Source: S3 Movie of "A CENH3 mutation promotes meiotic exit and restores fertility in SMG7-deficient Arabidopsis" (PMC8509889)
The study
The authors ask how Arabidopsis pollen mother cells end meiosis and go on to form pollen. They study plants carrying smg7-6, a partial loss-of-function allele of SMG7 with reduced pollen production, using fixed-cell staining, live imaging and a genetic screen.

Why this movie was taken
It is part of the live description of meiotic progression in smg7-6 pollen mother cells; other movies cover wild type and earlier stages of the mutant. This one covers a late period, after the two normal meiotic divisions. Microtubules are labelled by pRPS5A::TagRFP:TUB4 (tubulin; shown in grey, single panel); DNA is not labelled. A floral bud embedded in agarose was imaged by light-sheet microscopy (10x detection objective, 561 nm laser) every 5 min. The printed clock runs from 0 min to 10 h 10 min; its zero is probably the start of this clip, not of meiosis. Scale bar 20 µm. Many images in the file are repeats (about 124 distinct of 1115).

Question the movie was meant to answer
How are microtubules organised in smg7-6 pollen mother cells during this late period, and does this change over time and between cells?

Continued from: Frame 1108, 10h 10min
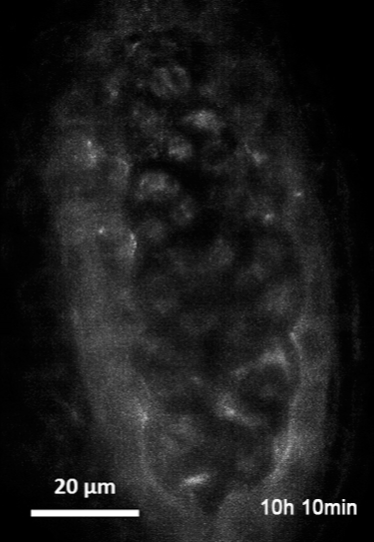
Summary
In this *smg7-6* anther, the pollen mother cells (PMCs) repeatedly build and dismantle spindles after the two normal divisions, then several probably divide into separate compartments. At 0min they hold many spindle-like rods, several probably sharing one cytoplasm. By 50min these become bundled arrays, which then disperse. Rods return at about 2h, persist to 2h 50min and are lost by 3h. A third round starts unevenly: in upper PMCs, tubulin rings and shells, probably perinuclear, collapse into spindles by 5h 30min, and most spindles are lost between 5h 50min and 6h 30min. No locule-wide fourth round follows. From about 8h, dark gaps open in several PMCs, leaving two or three rounded bodies that stay apart to the end, as in wild-type tetrads, while rods form only near the top at 8h 40min and perhaps at the base at 10h 10min. Rising and falling CDK activity probably drives the cycling. SMG7 normally brings TDM1 into P-bodies, which restrains translation and helps meiosis end (PMC13284301), so weak SMG7 may delay exit rather than abolish it. CDK activity, walls and DNA were not imaged, and no clear anaphase is visible.

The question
Microtubules alternate between compact spindles, bundled arrays, diffuse tubulin and probably perinuclear shells. Most PMCs change together at first (0min to 50min, 2h to 3h), then with lags (4h 50min to 6h 30min). Later, states coexist: at 9h a spindle-like rod near the top accompanies PMCs already split by dark gaps.

The movie clearly answers that organisation changes over time and between cells: three rounds are well supported, a fourth only in single cells. Cytokinesis is probable in several PMCs but rests on tubulin gaps alone. The movie cannot show chromosome separation. In the study's wild-type movie, the second spindles are followed by about 3 h without spindles and then tetrads, which supports attributing the extra rounds to *smg7-6*.

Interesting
1. Rounds come further apart (about 0h, 2h, 5h, then 8h 35min in one cell), and spindle lifetimes vary from about 40 min in round two to 70 min in one third-round PMC. The other *smg7-6* movie also shows lengthening gaps. CDK activity may rise more slowly each time. Moderately sure; imaging stress could also slow cycles. Test with a CDK activity sensor or cyclin reporter, and with reduced light exposure.

2. Synchrony decays along the locule, as also seen in the other mutant movie. PMCs may start in phase, then run independent oscillators, perhaps as cytoplasmic links close. The decay is fairly certain, the cause speculative. Test by tracking cells with a membrane marker, measuring dye movement between PMCs and staining callose.

3. Similar tubulin shells have two fates. At 5h to 5h 30min, and again at 8h 30min in the topmost PMC, they collapse into spindles; after 8h in divided PMCs they persist, like the rings around nuclei in wild-type tetrads. Each PMC may choose between another M-phase-like round and exit according to its CDK activity. The two fates are fairly sure, the cause is not: spindle-like arrays can form without chromosomes in the cyclin mutant *tam* (PMC6559805). Test with nuclear-envelope, histone and membrane markers in 3D.

